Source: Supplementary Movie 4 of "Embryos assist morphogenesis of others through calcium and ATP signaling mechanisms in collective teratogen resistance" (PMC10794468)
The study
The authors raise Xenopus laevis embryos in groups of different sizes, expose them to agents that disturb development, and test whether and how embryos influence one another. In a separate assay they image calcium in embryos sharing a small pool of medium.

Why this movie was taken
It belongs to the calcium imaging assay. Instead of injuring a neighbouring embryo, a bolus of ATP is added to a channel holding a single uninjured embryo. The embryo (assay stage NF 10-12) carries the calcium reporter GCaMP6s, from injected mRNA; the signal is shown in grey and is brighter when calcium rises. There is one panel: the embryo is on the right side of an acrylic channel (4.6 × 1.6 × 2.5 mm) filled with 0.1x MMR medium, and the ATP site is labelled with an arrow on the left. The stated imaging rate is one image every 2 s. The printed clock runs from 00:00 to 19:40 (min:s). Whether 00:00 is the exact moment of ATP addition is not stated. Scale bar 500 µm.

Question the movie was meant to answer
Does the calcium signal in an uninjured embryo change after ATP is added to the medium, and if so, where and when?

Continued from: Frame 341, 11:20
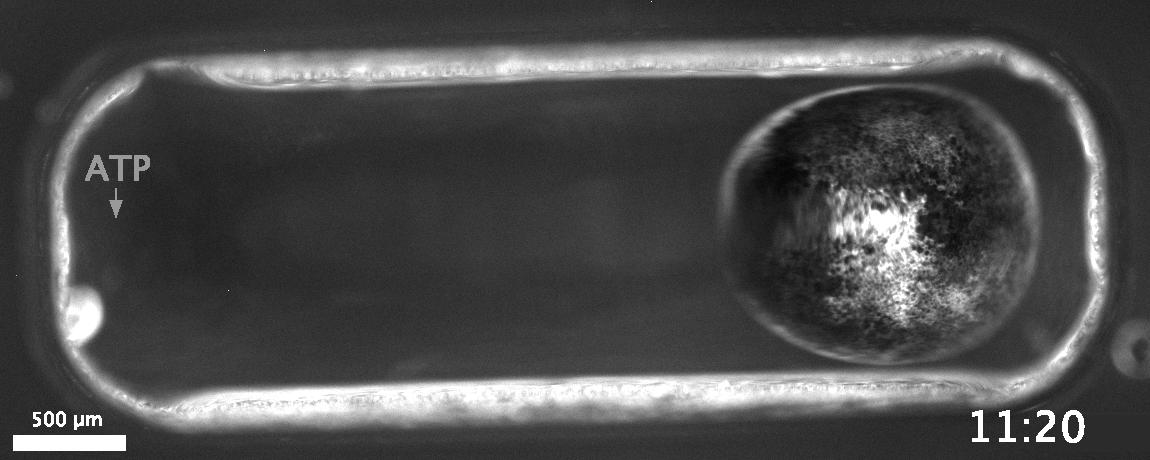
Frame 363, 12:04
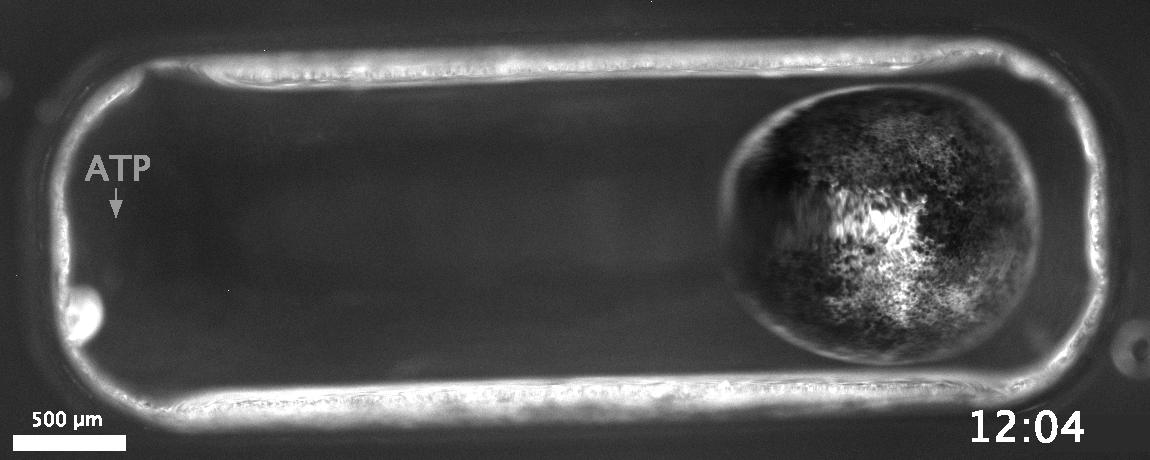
The surface cells keep lowering their calcium at the same slow rate, although little of it can be seen by eye over 44 s. The lower centre loses roughly a tenth of its remaining GCaMP6s rise, and the centre and upper flank lose several percent. The loss continues the minutes-long decline seen up to 11:20, with calcium supply tapering so gradually that pumping only slightly outpaces it.

The mosaic of bright and dark cells in the centre and lower flank keeps the same pattern, and no cell visibly fires again or drops out. Individual cells are therefore not pulsing at this stage. Such a stable mosaic could reflect lasting differences in calcium level, but also fixed differences in reporter or pigment that saturation hid earlier, so the darker cells I described as recovering faster may partly be cells that always looked dimmer. The sharp central edge and the dark far sector also stay as they were, with no sign of renewed spread.

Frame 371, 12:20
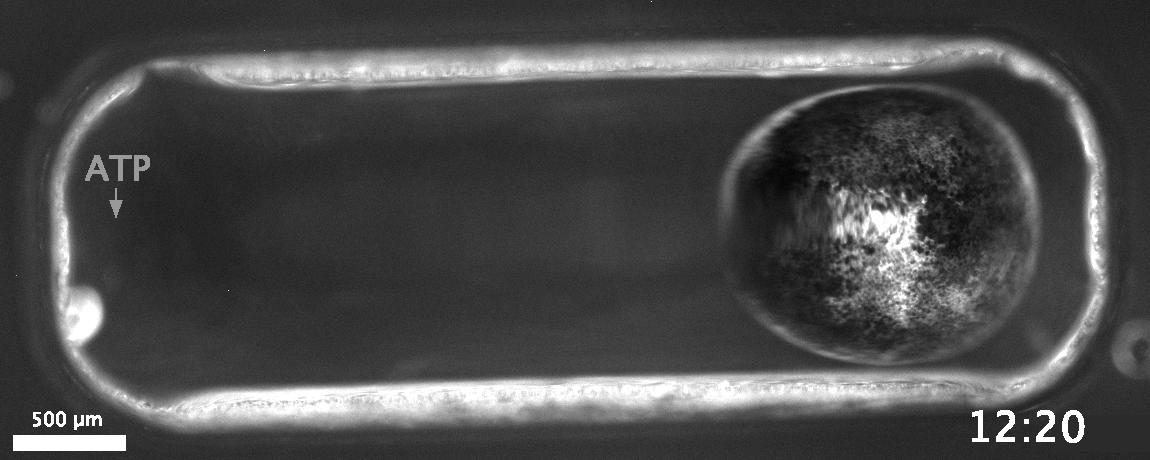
The surface cells keep their partial calcium elevation, and 16 s is too short to show by eye the slow decline under way. A brief dimming from about 12:06 to 12:18 involves the whole field and so comes from the lamp. GCaMP6s stays high in the centre and lower centre, individual bright and dark cells keep their places and relative brightness, and the dark far sector recruits no cells. Calcium removal therefore still only slightly exceeds supply.

The mosaic also stays in register, so the cells are not visibly contracting or rearranging in this interval. The surface was drawn toward the ATP by about 50 µm in the first minutes and has since recoiled by nearly half, yet calcium is still raised. In Xenopus gastrulae, contractions evoked by cell lysate likewise last only minutes (PMC12516192). Here the force probably came with the steep rise, and the remaining calcium is too low or too steady to maintain it. Cell movement is not producing the bright and dark pattern at this stage.

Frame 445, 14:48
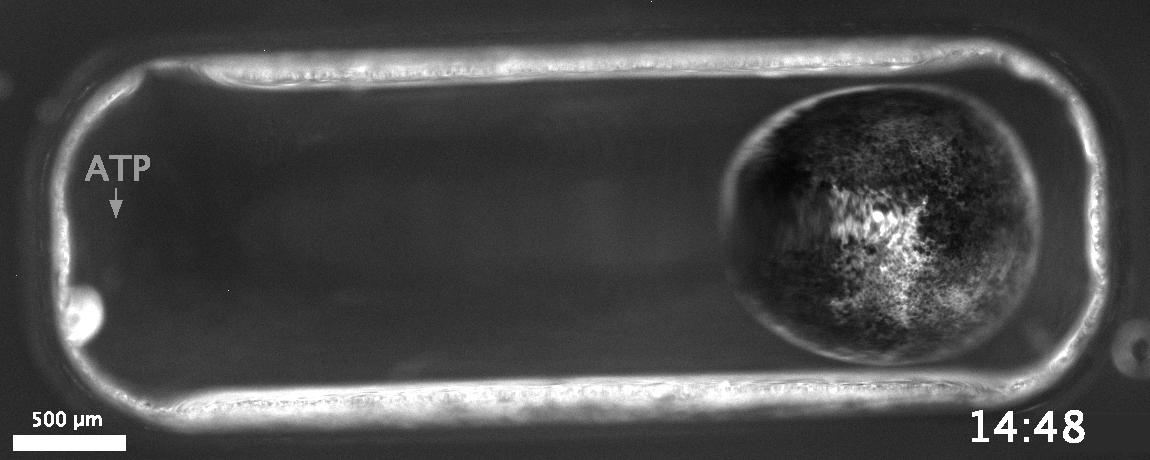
The surface cells continue the steady decline in calcium, now over an interval long enough to see it. GCaMP6s fades gradually and in place: the saturated centre breaks into separate bright cells, while the lower centre and upper flank grey. With no front sweeping back, each cell probably clears calcium locally as its supply tapers. The surface drifts about 5 µm further back from the ATP, so mechanical relaxation proceeds alongside the fall.

By about 13:34 one smooth, oval, roughly cell-sized site stands out in the centre, with a slightly dimmer one beside it, and both persist to 14:48. They were already saturated within the bright patch at 12:20, so neighbours dimming around them probably revealed them, rather than a fresh calcium rise. They may be slow-recovering cells, perhaps with stressed pumps or longer-lasting entry, or simply cells with more reporter or less pigment.

The sharp central edge stays with the same cells and the dark far sector still recruits no cells. The centre remains well above baseline.

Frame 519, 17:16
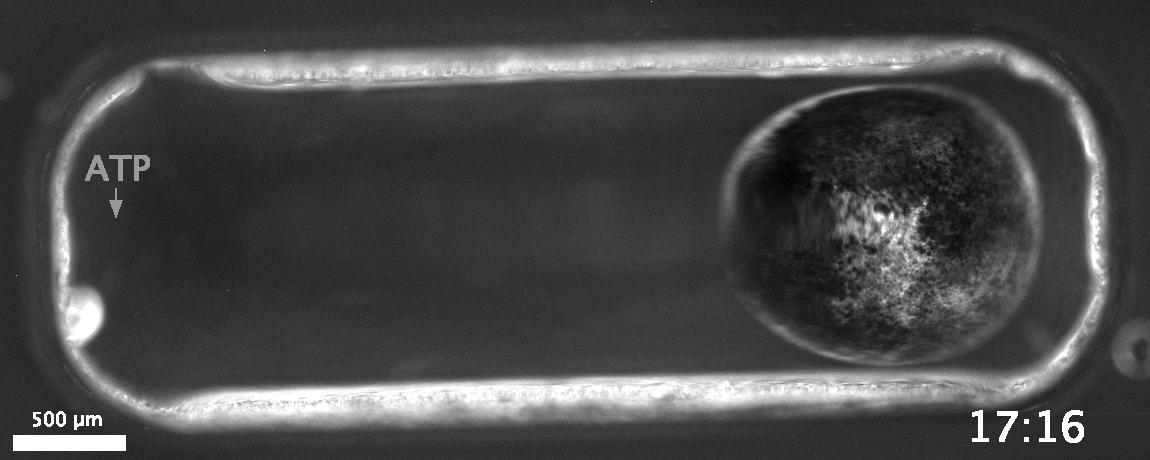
The surface cells continue their slow return toward resting calcium, and the two cell-like sites that stood out at 14:48 now join the decline. The brighter one shrinks stepwise from a smooth, saturated oval to a small spot beside a dark, roughly cell-sized patch, and its partner greys, mostly after 16:00. They were therefore late to recover rather than permanently bright, which weakens the idea of dying cells with failed calcium pumps, though extra reporter could have kept them saturated for longer. The shrinking is probably signal falling out of saturation from the margin inward; apical constriction, with pigment gathering alongside, is possible but cannot be resolved here.

Around them, GCaMP6s dims gently across the centre, lower centre and upper flank without a front, as expected if supply keeps tapering. The mottled far side changes much less, and the dark far sector stays silent. The centre remains well above baseline more than 16 minutes after onset.

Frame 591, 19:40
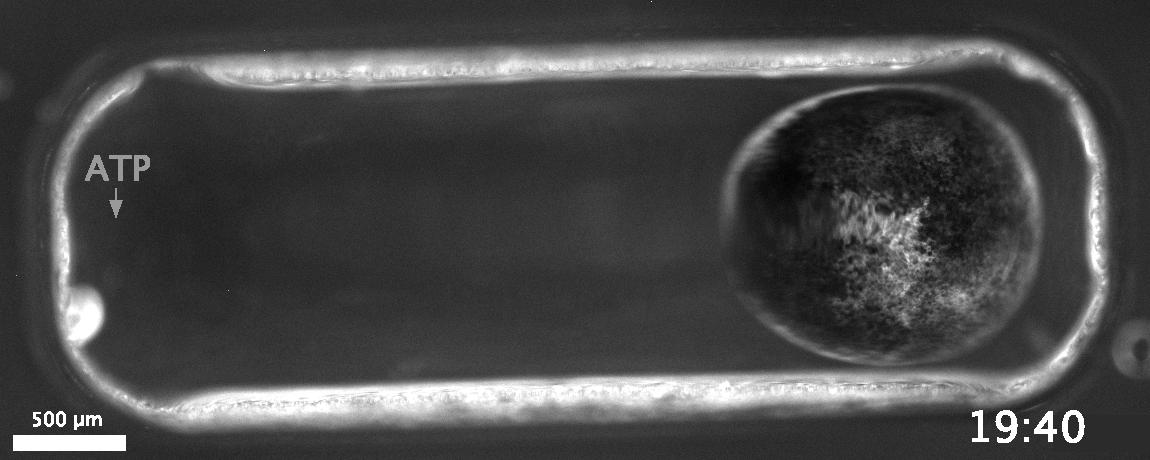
The surface cells continue their slow recovery, and the last late-recovering site now rejoins its neighbours. The bright spot left at 17:16 weakens by 17:40 and is lost in the surrounding mosaic by about 18:04, so its calcium supply has probably tapered too, with no sign of lasting damage. The dark, roughly cell-sized patch beside it persists and looks flatter. Pigment, sparse reporter or a slight change in cell shape could explain it.

The centre loses about a third of its remaining GCaMP6s rise over these 144 s, whereas the upper flank and facing side, already low, barely change. The sharp central edge still borders the same cells, the dark far sector stays silent, and no second wave appears.

The uninjured embryo therefore does respond after ATP addition: its facing side fires first, at about 00:40, recruitment is largely over within three minutes, and recovery is still incomplete 19 minutes after onset, with roughly 15–30% of the first rise left in most responding areas. The surface, drawn toward the ATP early on, has by now recoiled most of the way. This fits ATP as a sufficient trigger, but without a medium-only bolus or a receptor blocker, this movie alone cannot exclude flow or separate direct ATP action from relay.

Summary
Surface cells of this gastrula-stage embryo rest at low calcium, apart from one cell-sized far-side flash peaking at 00:16. From about 00:38, small groups of cells on the ATP-facing side raise calcium. The groups merge by 01:16 and the rise crosses the middle by 01:44, as a nearly straight front averaging 7–8 µm/s. Scattered cells fire ahead of it, and recruitment is largely over by 02:50. Behind the front, calcium falls by about a quarter of its first rise, partly rises again by about 03:20 on the facing side and 04:30 on the far side, then declines slowly in place to 19:40, without a retreating front or second wave. Meanwhile the surface slides about 50 µm toward the ATP by 03:20 and mostly recoils by the end.

In Xenopus gastrula ectoderm, ATP-driven contraction needs the receptor P2Y2 (PMC12516192), and embryos contract toward ATP given on one side (PMC6424563). Here, ATP carried by flow probably triggers cells directly, with possible local relay. Store release and then calcium entry would explain the two phases.

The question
Yes, calcium changes: the movie clearly shows where and when, but only partly shows why. Frames from 00:00 to about 00:36 give the baseline; those from 00:38 to 01:00 show onset on the ATP-facing side. Frames at 01:16, 01:44 and 02:28 show spread away from ATP, 02:20–04:30 the dip and second rise, and 04:44–19:40 slow, incomplete recovery. A dark far sector shows no cell-scale response. Delay after addition is unknown because 00:00 may not be that moment. With one embryo and no medium-only bolus or receptor blocker, flow or mechanical stimulation remains possible, and direct ATP action cannot be separated from relay.

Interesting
1. The brightest tissue has sharp, straight edges that travel with the cells. Dim tissue across its facing edge does respond, while a sector beyond its far edge stays silent. This could mark a clone with richer reporter, or a far sector with heavy pigment or little P2Y2. I favour uneven reporter, with low-to-moderate confidence. A co-injected red tracer in albino embryos, followed by ATP applied from the opposite side, would test this.

2. The surface starts sliding toward the ATP as the first cells fire, opposite to any push from the bolus. The displacement is secure; that calcium-driven actomyosin contraction causes it is likely but not shown. Blocking myosin II while imaging calcium would test whether the wave needs the pull, or only causes it.

3. The response is biphasic and then lasts over 19 minutes, ending with roughly 15–30% of the first rise left in most responding areas. In the study's movie of an injured embryo, the middle of the embryo is back near its starting level by about 10 minutes. Persistent ATP here could explain the difference. The dip and slow decline are secure in unsaturated tissue, the mechanism speculative. Calcium-free medium, and apyrase added during the plateau, would show whether entry and ATP are still needed.

